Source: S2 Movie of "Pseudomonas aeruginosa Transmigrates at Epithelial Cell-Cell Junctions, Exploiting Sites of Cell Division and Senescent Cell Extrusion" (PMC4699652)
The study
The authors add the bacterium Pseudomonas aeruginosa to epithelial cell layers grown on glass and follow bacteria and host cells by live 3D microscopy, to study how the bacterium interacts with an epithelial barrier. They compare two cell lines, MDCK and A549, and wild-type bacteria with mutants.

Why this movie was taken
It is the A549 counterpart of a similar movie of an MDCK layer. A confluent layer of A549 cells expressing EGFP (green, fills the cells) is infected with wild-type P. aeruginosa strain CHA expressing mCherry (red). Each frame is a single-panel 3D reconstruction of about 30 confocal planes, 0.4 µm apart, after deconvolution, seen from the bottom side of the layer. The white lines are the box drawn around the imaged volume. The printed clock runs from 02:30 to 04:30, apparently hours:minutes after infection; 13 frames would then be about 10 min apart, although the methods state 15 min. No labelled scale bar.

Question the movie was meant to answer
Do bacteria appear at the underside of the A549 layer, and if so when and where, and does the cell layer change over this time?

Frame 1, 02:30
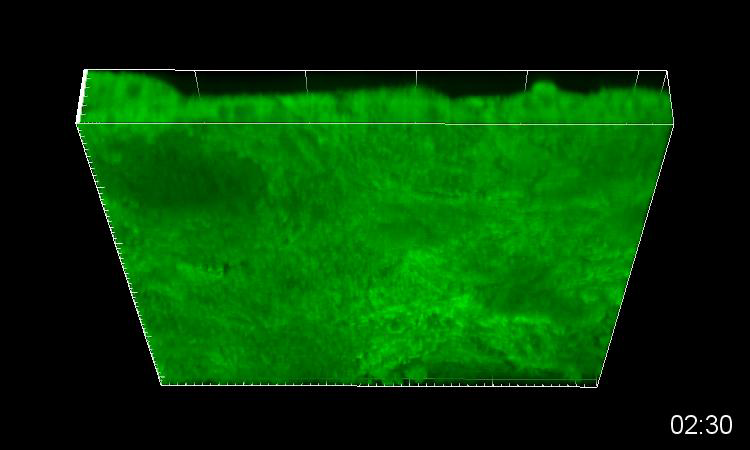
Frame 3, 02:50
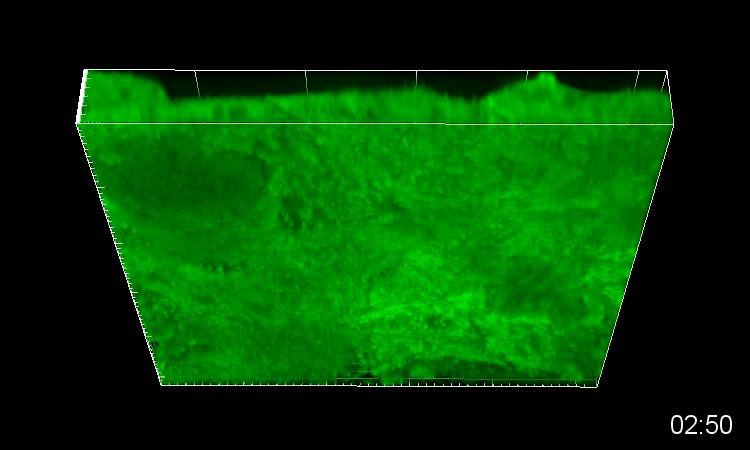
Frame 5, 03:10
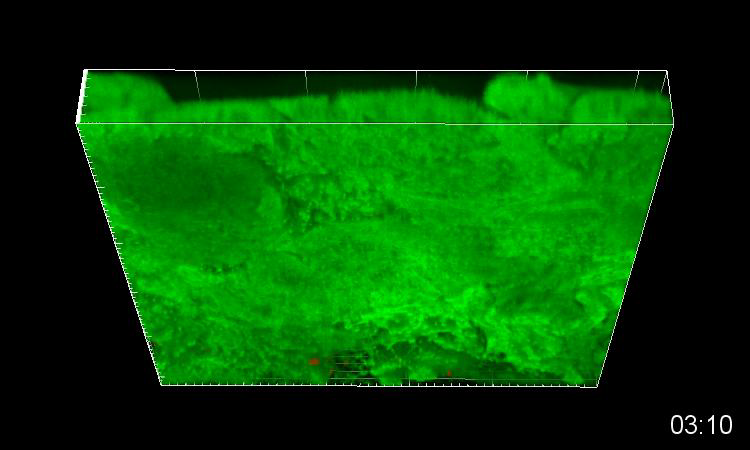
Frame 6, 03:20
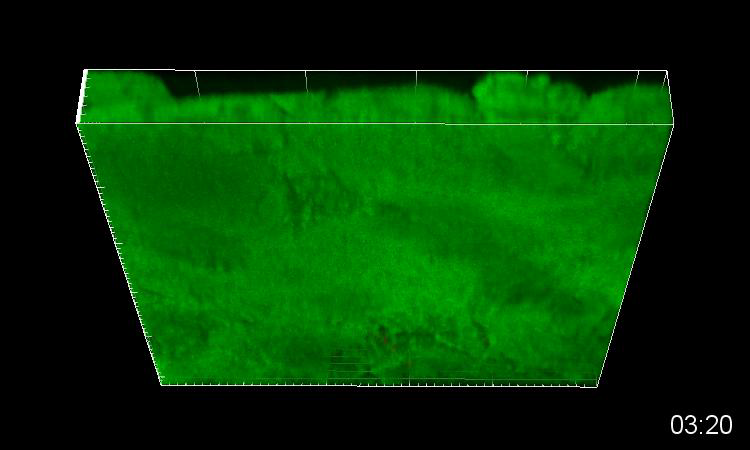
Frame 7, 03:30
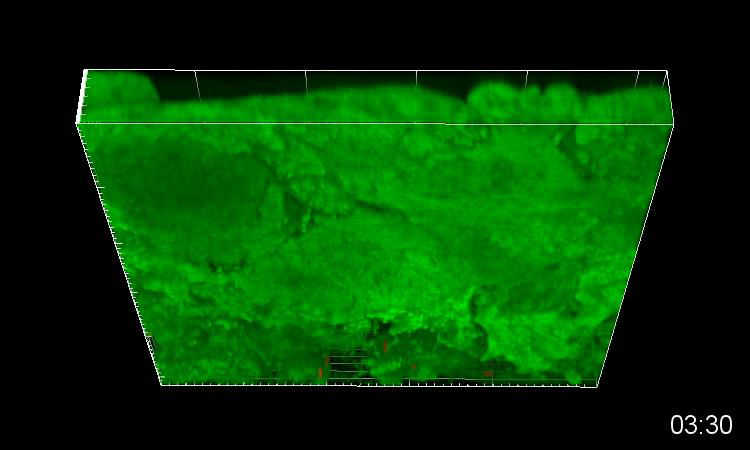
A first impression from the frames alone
The A549 sheet fails at weak places that exist long before bacteria are detectable beneath it. Seen: the row of pits present at 02:30 changes little for about an hour, then is an open hole with a bacterium by 03:50. The bright, rough basal zone at the near margin is also present at 02:30 and becomes the ragged retracting edge where bacteria first appear at 03:10. The border of the dim patch loosens from about 02:50, but its bacteria are first seen only at 03:40. Inference: poor contact or adhesion that already existed may set where the layer fails, with bacteria exploiting these sites rather than choosing them. Toxin delivery from above before 02:30 could instead have made the pits. Three sites in one movie could be coincidence.

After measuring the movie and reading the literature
Early flaws mark few of the openings
In one film of a lung-derived cell sheet attacked by Pseudomonas, a few flawed spots seen before any bacteria were visible underneath did open later, but only 4 of 16 openings away from one edge of the view had any early flaw, about what chance would give, so weak places do not explain where most of the sheet fails.

Lung-derived A549 cells form a leaky sheet. The first reader saw three places that looked flawed before bacteria were visible beneath, and proposed that pre-existing weakness decides where the sheet fails. That claim needs uninfected layers, mutants, a series from before infection and more fields. None exists here: this is one field, with no A549 control movie. The test that could be run went against the general claim away from the near margin.

What is seen: a short row of pits, one of them clearly stable for five frames, lies where a hole with bacteria is seen at frame 9. A rough zone at the near margin is present in frame 1, and 11 of the 15 red objects in frames 5, 7 and 8 lie in or beside it. A 0 h panel of the same field, absent from the movie, already shows this zone, so toxin is an unlikely origin for it. The dim-patch border is mixed: its largest hole came from unmarked sheet, but a smaller opening at its lower corner had a strong early sign and an early bacterium beside it.

Across the sheet, 4 of 16 openings away from the margin and 6 of 12 near it had a frame-1 sign, where chance gives 25-44%. Early roughness predicts frame-9 openings over the whole floor (AUC 0.69), but not without the margin (0.57); dark pits do not predict at all there (0.37-0.46). By frame 7 the same measure predicts the frame-9 and frame-13 openings, though not the persistent ones, and by then opening has begun. A notch seen at 0 h is gone by frame 1, so flaws may also close.

Timing is soft. Red and open pixels jump at frame 9, fall at frame 10 and rise again, and frame 6 is blurred. The imaged plane moves, and a tilted sheet could make the near margin look first. The clock probably runs slow: frames 9 and 13 match the 4 h and 5 h panels, so frame 1 is near 2 h, when A549 entry begins on average.

Ordinary reading: A549 junctions are patchy, bacteria enter at many borders, and cells retract, by the paper's mutants in a type III secretion-dependent way. That uneven fluorescence means weak adhesion, or lets bacteria in, is untested. The source paper already says that the bacterium exploits natural weaknesses, and reviews repeat it. What remains is a single-field hint about one margin zone.

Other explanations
1) General rule, pre-existing weakness sets where the sheet fails. For: whole-floor AUC 0.69, the pit row, the corner opening [289,226], 11 of 15 early red objects at the rough zone, interrupted ZO-1 in A549 (S1 Fig). Against: 4 of 16 openings at y<318 had an early sign, AUC 0.57 or less there, pits 0.37-0.46, largest hole unmarked; a notch in the cut face at 0 h (x about 301, mapped by eye) is gone by frame 1, while the later cleft at x about 477 looked intact at 0 h. About 15%.
2) Toxin or bacteria made the flaws before frame 1. For: average A549 entry begins near 2 hpi and retraction just after, about the true time of frame 1 if frames are 15 min apart; the pit row cannot be resolved at 0 h. Against: rough zone present at 0 h. About 15% for the pit row, low for the rough zone.
3) Imaging geometry: tilt or uneven height makes the clipped bottom plane reveal gaps and bacteria at the near margin first. For: red and open pixels rise, fall and rise; the margin is dark from the start. Not excluded; about 40% as a substantial contributor, compatible with the others.
4) Coincidence: 32% of random points lie near an opening and the sites were picked by eye. Plausible for the pit row.

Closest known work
Nearest: PMC4699652 (opened; the source). Same: entry at natural weaknesses, A549 permissive because of discontinuous junctions. Differs: its named weak sites are division and extrusion in MDCK. PMC5770805 (passages opened): same group's review, naturally occurring mini-breaches. PMC10062669 (passages opened): access through injured, repairing or incompletely polarized epithelium, then toxin-driven retraction. PMC4816407 (passages opened): bacteria swarm to fresh wounds, not to intact or 1 h healed ones. PMC5158079 and PMC3320588: abstracts only, not opened. Left as new: only that, in one A549 field, a rough basal zone seen at 0 h coincides with where most early bacteria are seen; none of the searches found that mapped.

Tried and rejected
First run of the prediction test returned no output; rewritten as a check. Lateral drift: registration gave zero shift in every frame, weak because fixed patterns may pin it. Saturation: about 0.1% of pixels. Strong-pit count (10 of 16) not used as proof because pits cluster. My first draft called the dim-patch site a plain failure; the corner opening [289,226] speaks against that and it is now called mixed. Not run: frame-1 signal at each early red object's position, and correction for perspective and tilt (the z-stack is not available, only rendered views). The opening threshold (0.6 of local mean) also catches shaded floor near the margin, hence the y<318 repeat.

